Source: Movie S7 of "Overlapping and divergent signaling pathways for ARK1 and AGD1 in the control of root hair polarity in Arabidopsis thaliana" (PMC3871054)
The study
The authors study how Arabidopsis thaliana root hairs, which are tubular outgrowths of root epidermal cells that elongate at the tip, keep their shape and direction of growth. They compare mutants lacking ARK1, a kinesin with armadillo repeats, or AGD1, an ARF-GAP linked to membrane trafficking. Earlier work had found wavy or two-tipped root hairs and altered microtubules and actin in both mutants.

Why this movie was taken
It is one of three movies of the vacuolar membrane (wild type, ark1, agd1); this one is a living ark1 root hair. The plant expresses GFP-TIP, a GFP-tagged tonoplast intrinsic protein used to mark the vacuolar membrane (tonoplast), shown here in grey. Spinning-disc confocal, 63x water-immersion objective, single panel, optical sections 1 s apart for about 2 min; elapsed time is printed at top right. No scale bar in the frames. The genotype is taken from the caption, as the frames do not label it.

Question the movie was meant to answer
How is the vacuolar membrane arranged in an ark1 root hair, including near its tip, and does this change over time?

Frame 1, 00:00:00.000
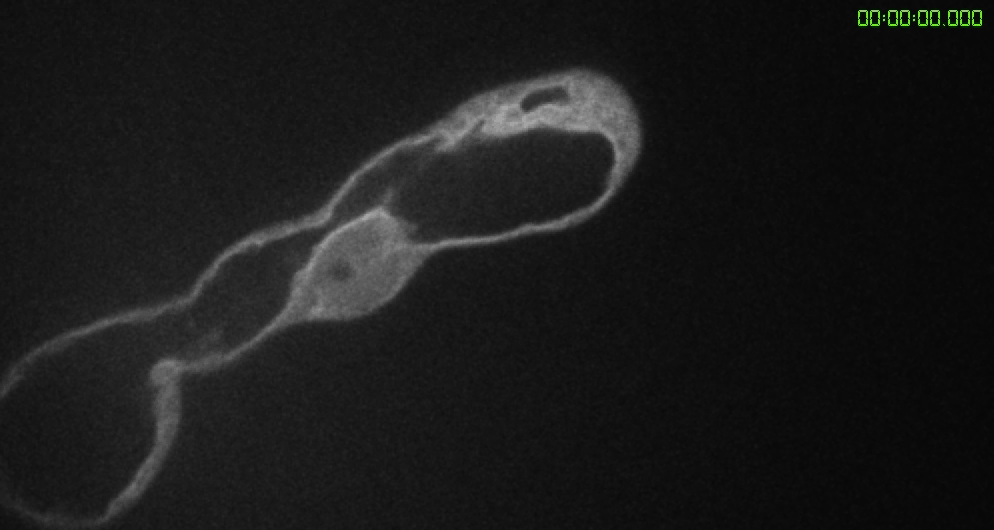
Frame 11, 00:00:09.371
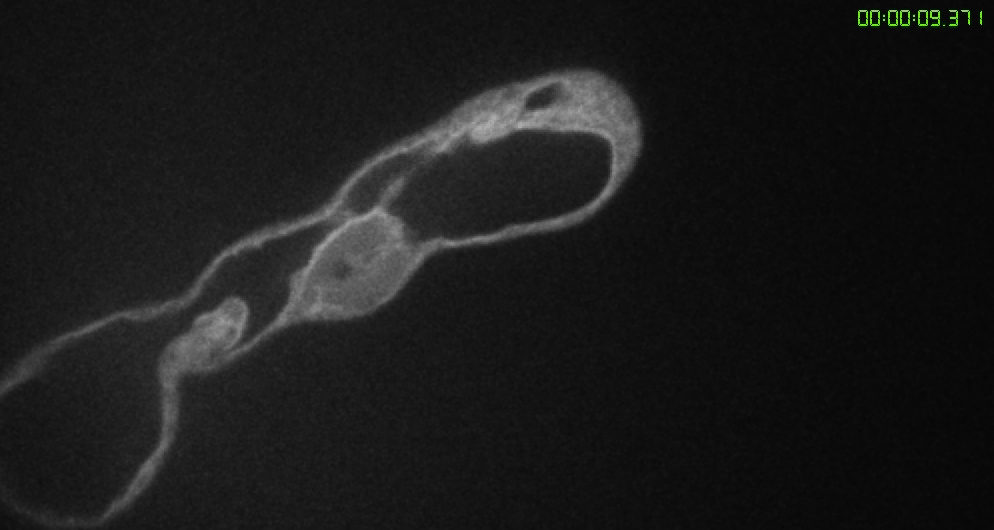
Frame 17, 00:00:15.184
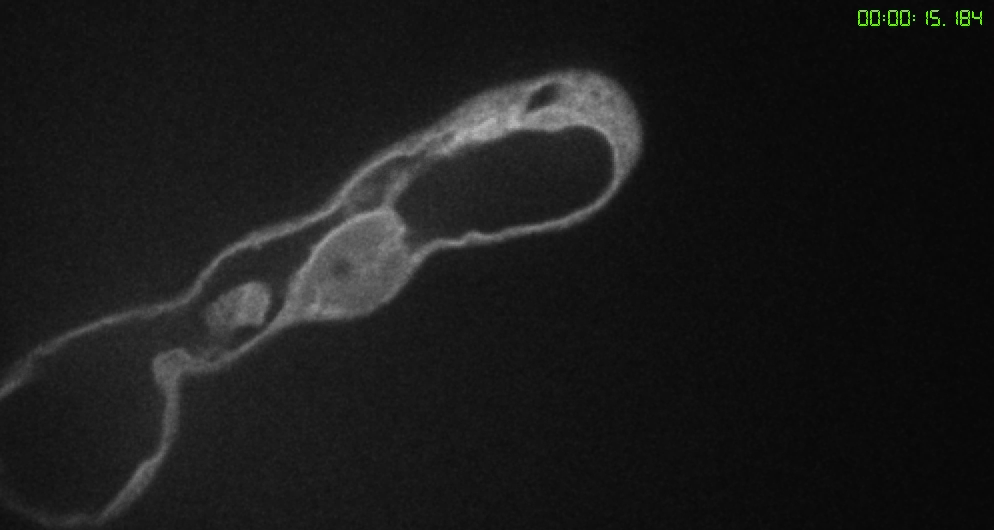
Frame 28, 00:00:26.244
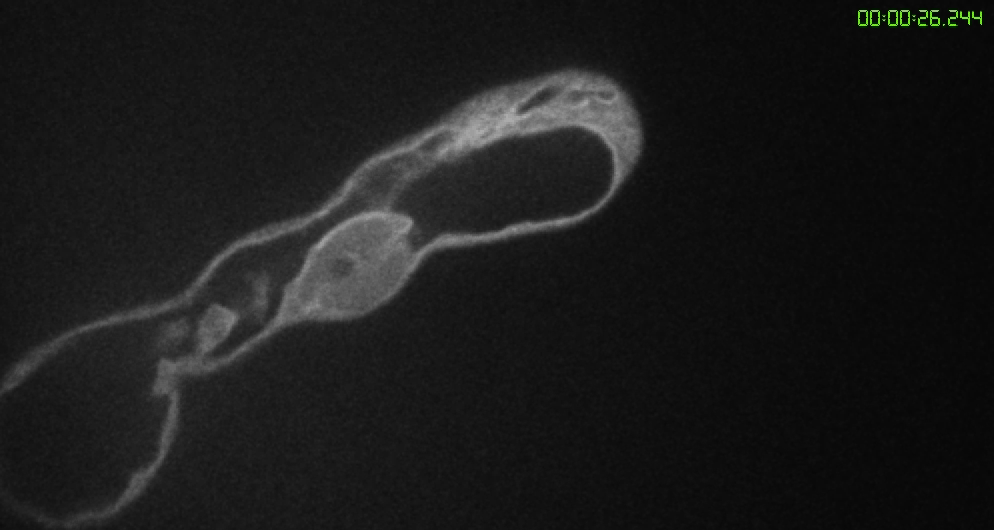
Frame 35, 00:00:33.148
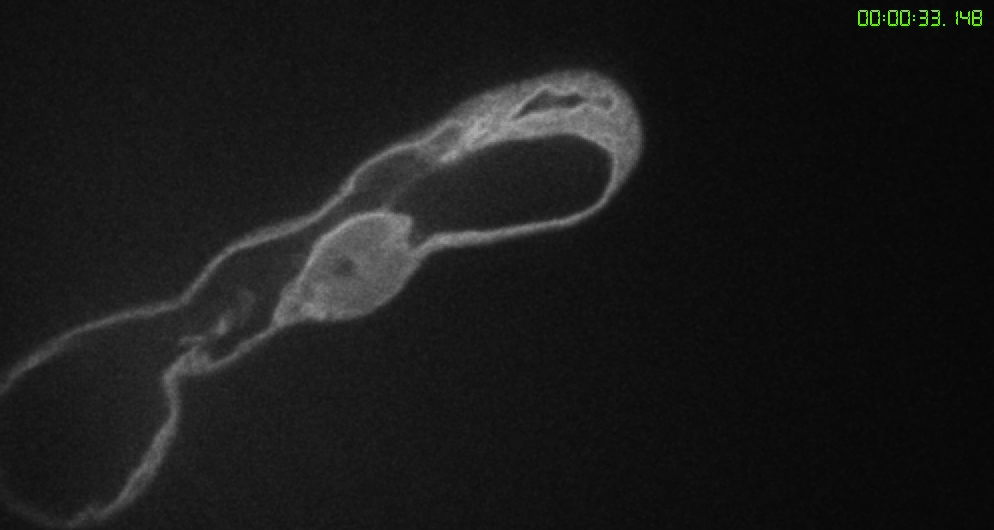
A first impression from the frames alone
The tip vacuole loses area steadily while the hair outline barely changes: the cytoplasmic cap may be rebuilding. Seen: the border between the large vacuole and the cap retreats almost throughout. The vacuole's profile falls by about 40% (earlier note) and the cap thickens, especially at its rear after about 90 s. The outline changes by only a few percent, so cytoplasm must replace vacuole in this plane. Inference: an invaded tip may be recovering a cytoplasm-rich dome, fed from the shank, which would make vacuole invasion in ark1 episodic rather than fixed. The vacuole could instead rotate or slide out of the section.

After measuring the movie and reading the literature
Root hair tip vacuole narrows from one side
In the one mutant root hair filmed, the large fluid-filled compartment at the tip lost about 30% of its visible area in two minutes because cytoplasm thickened along one flank, but its front end stayed at the tip and the one normal hair filmed lost even more, so a recovery of the growing tip is not shown.

A growing root hair normally keeps its vacuole behind a dome of dense cytoplasm. In this ark1 hair a large vacuole reaches almost to the apex. The first reader saw it lose about 40% of its profile and suggested that the dome was being rebuilt.

What cannot be tested comes first. The recording is one plane of one ark1 hair for two minutes. Vacuole volume, cycles of invasion and withdrawal, the role of actin, and any effect on growth are out of reach.

The shrinkage is real in this hair. Repeated segmentation gives a loss of 27 to 37%, with the outline changing by at most 3%. The nucleus keeps its position and brightness, so drift of stage or focus is unlikely.

The retreat is on one side. The front of the vacuole is at the same place at the start and end. Cytoplasm on the upper flank thickens from about 49-66 to 82-97 px, while the layer ahead and below stays at about 10 to 16 px. Between these, at 15 to 30 degrees, it gains 4 to 11 px, which is the only frontal thickening. The decline is fairly steady for the whole profile (83% of steps), but not in the apical part (43%), where the border partly reverses at the end.

The other genotypes weaken the recovery idea. In the one wild-type hair the distal vacuole profile falls by 50 to 71% in all nine settings, with steady width and edge sharpness, after first moving toward the tip. In the one agd1 hair the profile grows by 22 to 59%. Changes of this size thus occur with normal ARK1; one hair per genotype does not give a normal range, and the wild-type vacuole withdraws along the axis rather than sideways.

Some measurements favour refilling: fluorescence in the tip plane rises by about 20%, and the rear is 5% lower at the end. Yet movement from the shank was not shown. The lumen becomes hazier, which leaves flattening or turning of the vacuole open.

The paper calls the tonoplast dynamic and mutant protrusion occasional, without a time course. Figure 6B matches the last frames of this movie and is shown as an invaded apex. Published work reports actin-dependent tonoplast movement in root hairs.

Verdict: a real, one-sided rearrangement of a known kind; recovery is not supported. A modest lead remains: the front shows no net retreat in 2 of 2 mutant hairs, whereas it moves widely in 1 of 1 wild type.

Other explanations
1) The vacuole turns, flattens or slides relative to the section, without much volume loss, as the main cause (about 15%; it may also contribute to the best reading). FOR: lumen haze rises 29.0 to 32.8 while the rear lumen does not (25.7 to 24.6), most near the advancing border; scatter from thicker cytoplasm would do the same. AGAINST: nucleus and ventral border are fixed. Deciding test, volume from z-stacks, cannot be run.
2) Dome rebuilding fed from the shank, the first reader's idea (about 7%). FOR: tip fluorescence in plane rises about 20% (1.88 to 2.25 M), the rear total is 5% lower at the end (2.69 to 2.56 M), total +4%; cytoplasm at 15 to 30 degrees thickens by 4 to 11 px. AGAINST: no axial retreat, thinner ventral-apical layer, late reversal near the tip, and rear totals that mostly fluctuate. Patch tracking gave about +0.3 px/frame in the rear strand and -0.8 near the upper apex; it was not validated and does not decide. Optical flow was negative along the upper flank but confounded by the moving border. Tests of cycles and of growth cannot be run.
3) Stage drift, focus drift, bleaching or segmentation as the whole cause (about 3%): checks speak against it.
Where the volume would go is open: the tip and rear lumina look joined at about frames 50 to 60 and later separated by a strand, but the mid-vacuole widths were uninformative.

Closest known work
Nearest: PMC3871054 (opened): same movie, dynamic tonoplast, occasional protrusion; no time course. PMC4195547 (passages opened): GFP-VTI13 vacuole membrane in root hairs is dynamic, this stops with latrunculin B and not with oryzalin; same kind of movement, no ark1 and no area measure in those passages. PMC3792037 (passages opened): large vacuoles approach the root hair tip within about 1.5 min of latrunculin B; minute scale, opposite direction. PMC8364238 (passages): spirrig hairs, fragmented vacuoles. PMC7606470 (passages): ARK1 and RHD3; only a reference to Galway 1997 on rhd3 vacuoles, not opened. PMC10654324 (passages): nothing on vacuole withdrawal. PMC6801981, PMC4411111: abstracts only.
Left as new: the measured one-sided narrowing with a fixed front in one ark1 hair. Ten searches of an open-access subset cannot exclude other reports.

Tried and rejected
Optical flow and patch tracking: confounded or not validated. First nucleolus readout used wrong coordinates; replaced in a check. Nucleus width along one line was unreliable (39.5 to 70.5 px on one side) because the line runs into adjoining cytoplasm. Mid-vacuole width: dominated by passing bodies. The first wild-type and agd1 values came from one setting each; now replaced by nine settings each. Small-vacuole area at threshold 60 misses dim ones. Micrometres not given: the movie has no bar, and the Fig 6 bar would imply an unusually wide hair. Segmentations differ between genotypes, so only sign and rough size are compared.

